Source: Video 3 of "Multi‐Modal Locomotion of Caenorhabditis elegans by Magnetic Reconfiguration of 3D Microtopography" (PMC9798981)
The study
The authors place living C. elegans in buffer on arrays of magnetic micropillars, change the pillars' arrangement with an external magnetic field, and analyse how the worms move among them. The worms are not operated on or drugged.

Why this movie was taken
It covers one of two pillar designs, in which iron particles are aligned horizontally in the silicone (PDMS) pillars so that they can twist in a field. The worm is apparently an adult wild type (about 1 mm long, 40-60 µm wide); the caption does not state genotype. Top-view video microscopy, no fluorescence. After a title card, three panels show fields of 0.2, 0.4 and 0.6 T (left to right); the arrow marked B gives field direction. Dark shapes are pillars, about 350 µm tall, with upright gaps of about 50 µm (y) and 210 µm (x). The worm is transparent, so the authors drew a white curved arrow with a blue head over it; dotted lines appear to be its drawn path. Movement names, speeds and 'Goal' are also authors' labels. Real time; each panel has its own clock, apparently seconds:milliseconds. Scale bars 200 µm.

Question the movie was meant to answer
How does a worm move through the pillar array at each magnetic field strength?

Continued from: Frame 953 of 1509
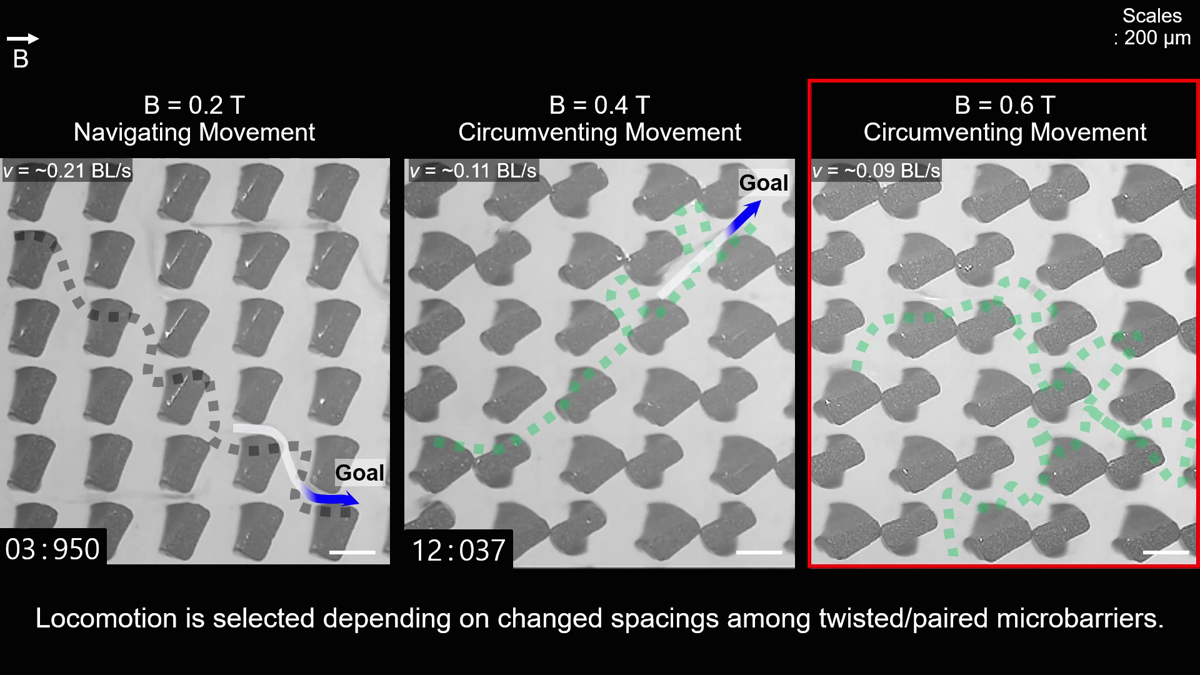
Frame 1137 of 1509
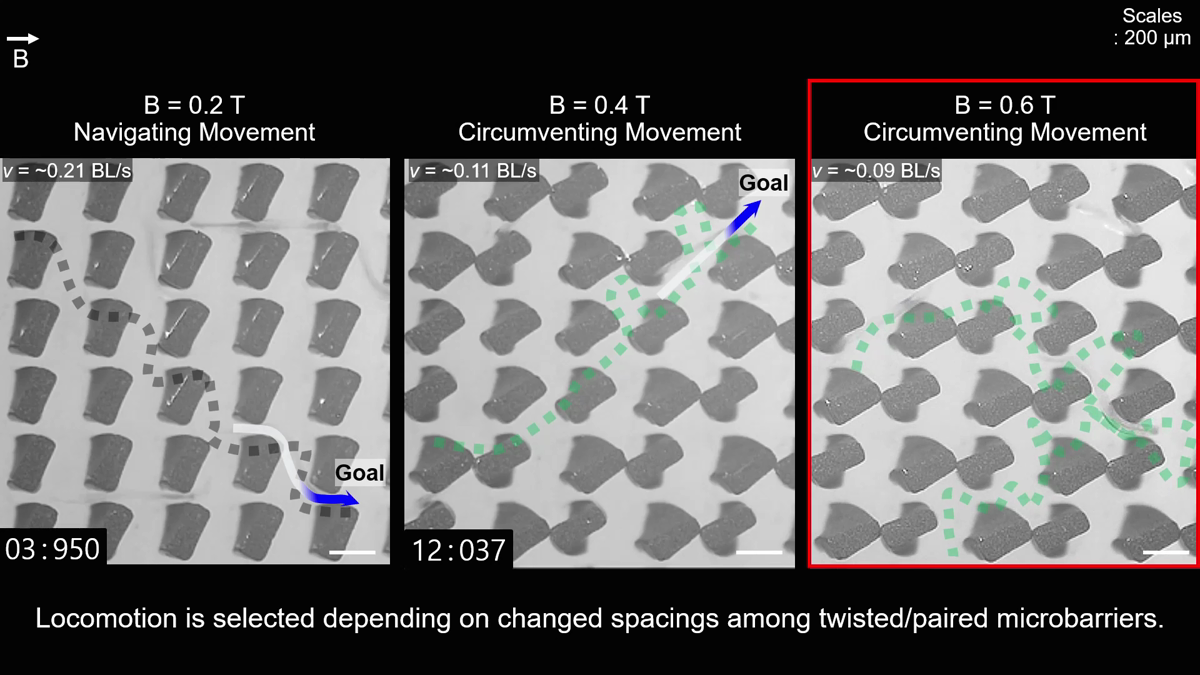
The 0.6 T worm is making real headway again, by steering around pillars and changing course when one blocks it. It turns out of the row gap past the end of the joined pair and bends tightly around the underside of an unpaired neighbour. Its front end then meets the next pillar, folds sharply against that flank and stays there for about 0.7 s. Within about 0.1 s the front end has left the pillar and points down towards the row below. From there the worm advances again, its body passing diagonally between pillars and curving beneath one in the next row.

The change of course is too fast for the frames to show whether the worm backed up, swept its head across, or released a bend stored against the pillar. Touch receptor neurons may have triggered it, but the contact alone does not prove that. The detour costs net progress, while the tight curves suggest that single pillars brace the bends well.

Another worm coils and uncoils in a wider opening, so this array allows deep bending, and a further worm comes in along the tracked worm's starting flank.

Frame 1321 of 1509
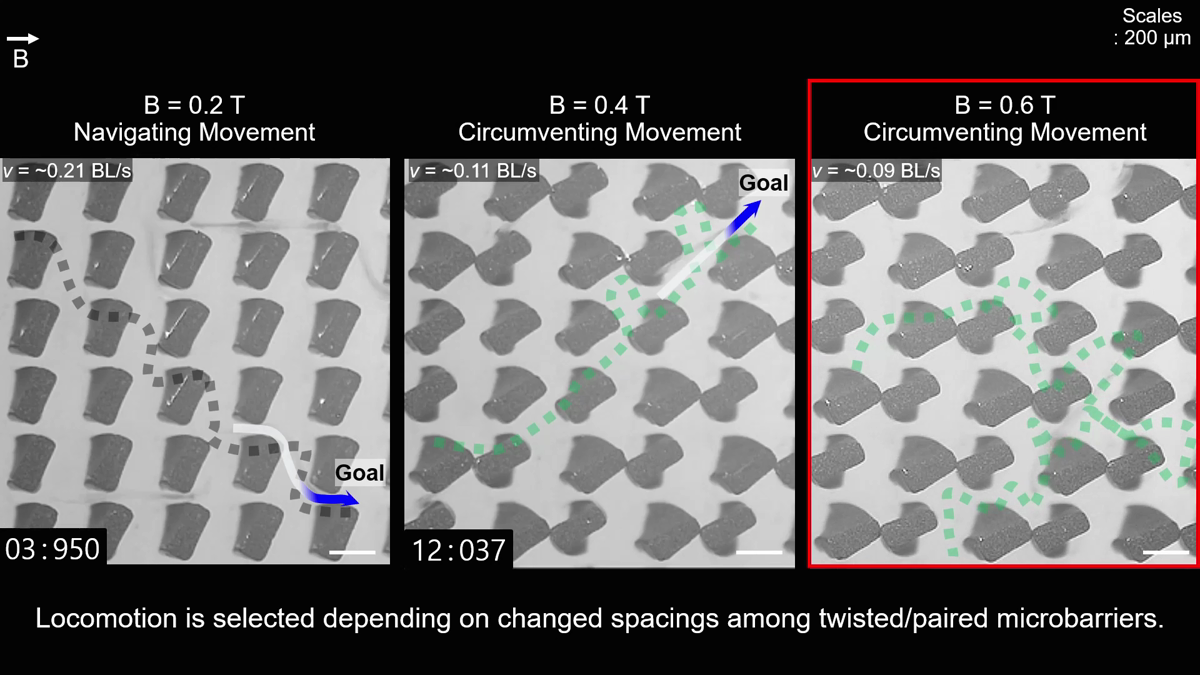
The 0.6 T worm backs out of one passage and finds another round the opposite end of the same joined pair. Its front end pushes into the gap beside the lower pair and bends down round that pair's outer end. The whole body then slides backward for about 1.5 s: the rear climbs round the unpaired pillar above, while the front end withdraws along the track it had just made. This is a reversal. Contact at the front may have made command interneurons switch the wave's direction, but spontaneous reversals are also common in *C. elegans*.

The worm then turns instead of trying again. Its front end sweeps back under the outer pillar of the joined pair next to it, and the body coils almost completely round that pillar, with the front reaching the closed junction from below. In other work, touch-evoked backing is followed by a tight turn that changes direction (PMC3614513); this sequence resembles that, though the pillar may shape the coil. The front end then leaves the junction and the body stretches diagonally down to the other outer end of the lower pair. Strong one-sided contraction, braced by the pillar, probably made the coil.

Another worm bends and shifts along the upper row gap.

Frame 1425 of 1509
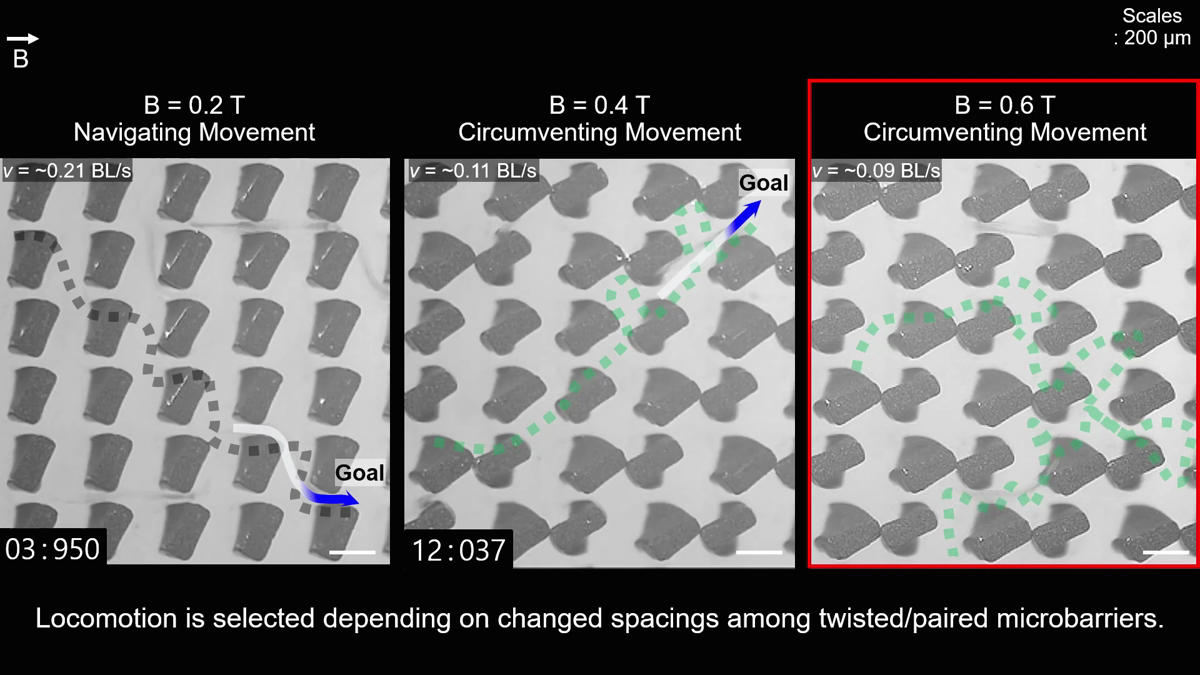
The 0.6 T worm gets round the joined pair that lay in its way and crosses the opening to the next one. Its front end wraps down round the pair's outer end and reaches along the row gap to the underside of the neighbouring pair, while the rear still trails back into the row above. The front appears to rest close to that neighbour's closed junction for about half a second, then fades from there while the rear swings down out of the upper row. The front soon shows again along the neighbour's underside and moves farther on. By the end the body drapes round the outer end of the first pair and curves along the gap below it, so the worm has gone around a closed junction and not through it.

A junction is again met, and left, before progress resumes, which fits head probing guided by touch; a short withdrawal is likely but the faint front does not prove it. The pillar end probably braces the bend as the rear is drawn round. Such detours help explain the low net speed.

The other worm keeps reshaping in the upper row gap, from a hooked bend to nearly straight, with little net travel. Active bending there does not guarantee headway.

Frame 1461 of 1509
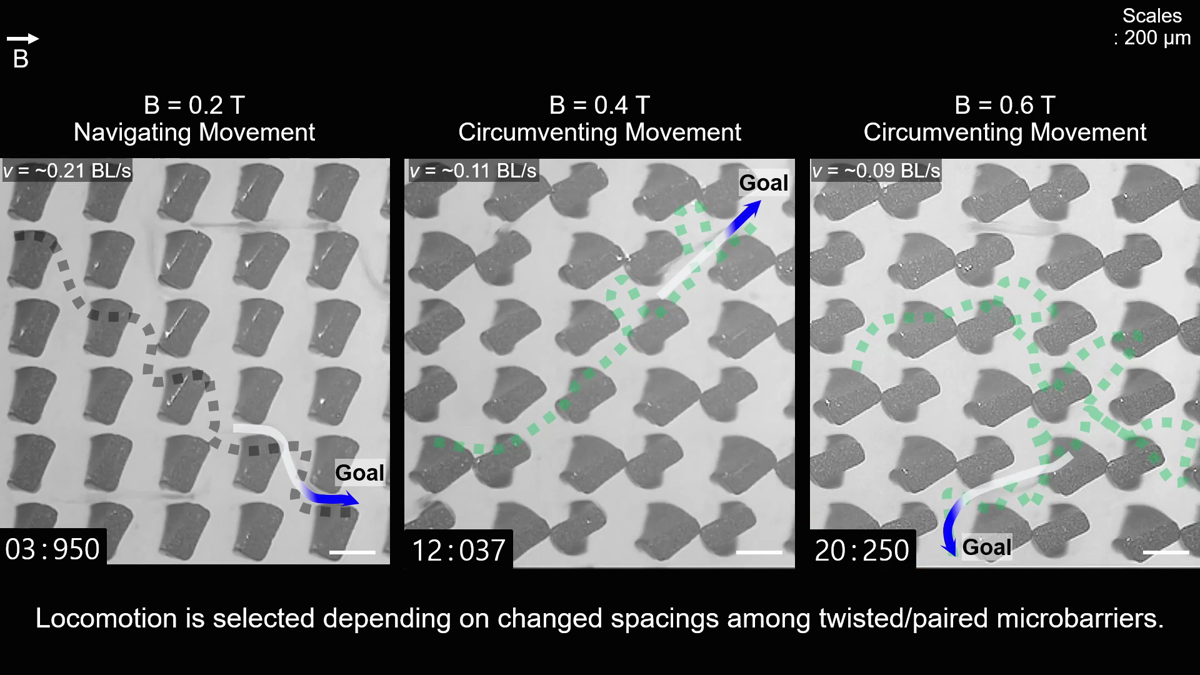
The 0.6 T worm ends its run rounding one more joined pair. The authors' overlay draws its rear still over the outer end of the pair it had just passed, its mid-body stretched along the row gap, and its head turned down into the wide opening beside the next pair. The worm probably makes this with a gentle bend behind and a stronger opposite bend at the head, braced by pillar ends, but the overlay hides most of the faint body, so the head turn is not independently visible. The later stillness is a held picture.

The drawn head ends about 1.2 mm from where it started, against about 1.3 mm at 0.2 T and 1.1 mm at 0.4 T. The worms thus cover similar net distances, but the clocks stop at 20.25 s, 3.95 s and 12.04 s. Net speed falls about sixfold from 0.2 to 0.6 T, more than the reported speeds suggest, so those may not measure net progress. The drawn route at 0.6 T is about 5 mm long, so much of this worm's travel went into looping and backtracking. Pauses, individual choice or a direct field effect cannot be ruled out with one tracked worm per field.

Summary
*C. elegans* moves by alternating body-wall muscle contraction, which from other work depends on motor neurons, stretch feedback and touch. Solid posts can turn sideways pushes into thrust, so pillar arrangement should affect each stroke. At 0.2 T, with pillars twisted but separate, the worm wove diagonally, advancing one row and one column about every 1.3 s. It finished at 3.95 s in the same S-bend it began with. In other work, worms in fixed post arrays also weave along diagonals when post spacing suits their body wave (PMC2430527). At 0.4 T, pairing was incomplete. The worm threaded unpaired gaps, bent up to a closed junction, lay nearly still for about 1.5 s, then swept its front end repeatedly between the next closed junction and the facing pillar before its rear came free; it left at 12.04 s. At 0.6 T, the worm followed a joined pair's flank, paused for about 1 s, turned round single pillars, reversed out of one passage, coiled round a pillar and rounded a joined pair, ending at 20.25 s. Net head displacement was similar in all three runs (1.3, 1.1 and 1.2 mm), so the cost was mainly time: exploring closed passages, detours, backing and short pauses. Poorer bracing in wide openings may add to it.

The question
The movie answers the question partly. At 0.2 T, the worm weaves steadily between separate pillars (frames 105-317). At 0.4 T, it combines threading of unpaired gaps, a pause, front-end searching and a way round a joined pair (frames 376-736), so "circumventing" is only part of its behaviour. At 0.6 T, it mainly goes around pillars and joined pairs, with a clear reversal (frames 829-1429). Reported speeds fall from 0.21 to 0.11 and 0.09 body lengths per second; net head displacement over the clock falls more, from about 0.34 to 0.09 and 0.06 mm/s. Geometry is the simplest cause, because the turns happen at pillars and closed junctions, and the authors' supplement reports no preferred direction along the field in a chamber without pillars. Field and geometry still change together here, and one worm is tracked per field. Wave frequency stays unclear, and no panel shows 0.05 T or zero field. In the companion video with upright pillars, worms go straight along the rows and columns, so diagonal weaving is not their only way through this kind of lattice.

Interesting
1. The 0.4 T worm kept its rear in one unpaired gap while its front returned three times to a closed junction, 1-2 s apart (frames 598-697), after about 1.5 s of near stillness. I am confident of the sweeps and the pause, less sure that the worm was testing the junction and not just swinging freely in a wide opening. Opening that junction mid-run by lowering the field would test it.

2. The 0.6 T worm reversed for about 1.5 s out of one passage, coiled round a pillar and took the other end of the same pair (frames 1174-1321). I am confident of the reversal, unsure of its trigger. In other work, touch-evoked backing leads into a tight turn (PMC3614513), and *mec-4* and *mec-10* worms are slower in post arrays (PMC2430527). Timing reversals after contact in wild type, *mec-4* and nose-touch mutants would test whether touch starts them here.

3. Within one field, worms threaded unpaired gaps but went around closed junctions, and neighbouring worms ranged from straight to coiled. Local geometry may therefore matter more than field strength, with individual state adding variation. Confidence is low to moderate. Fixed non-magnetic replicas, with and without field and with many worms, would separate these effects.

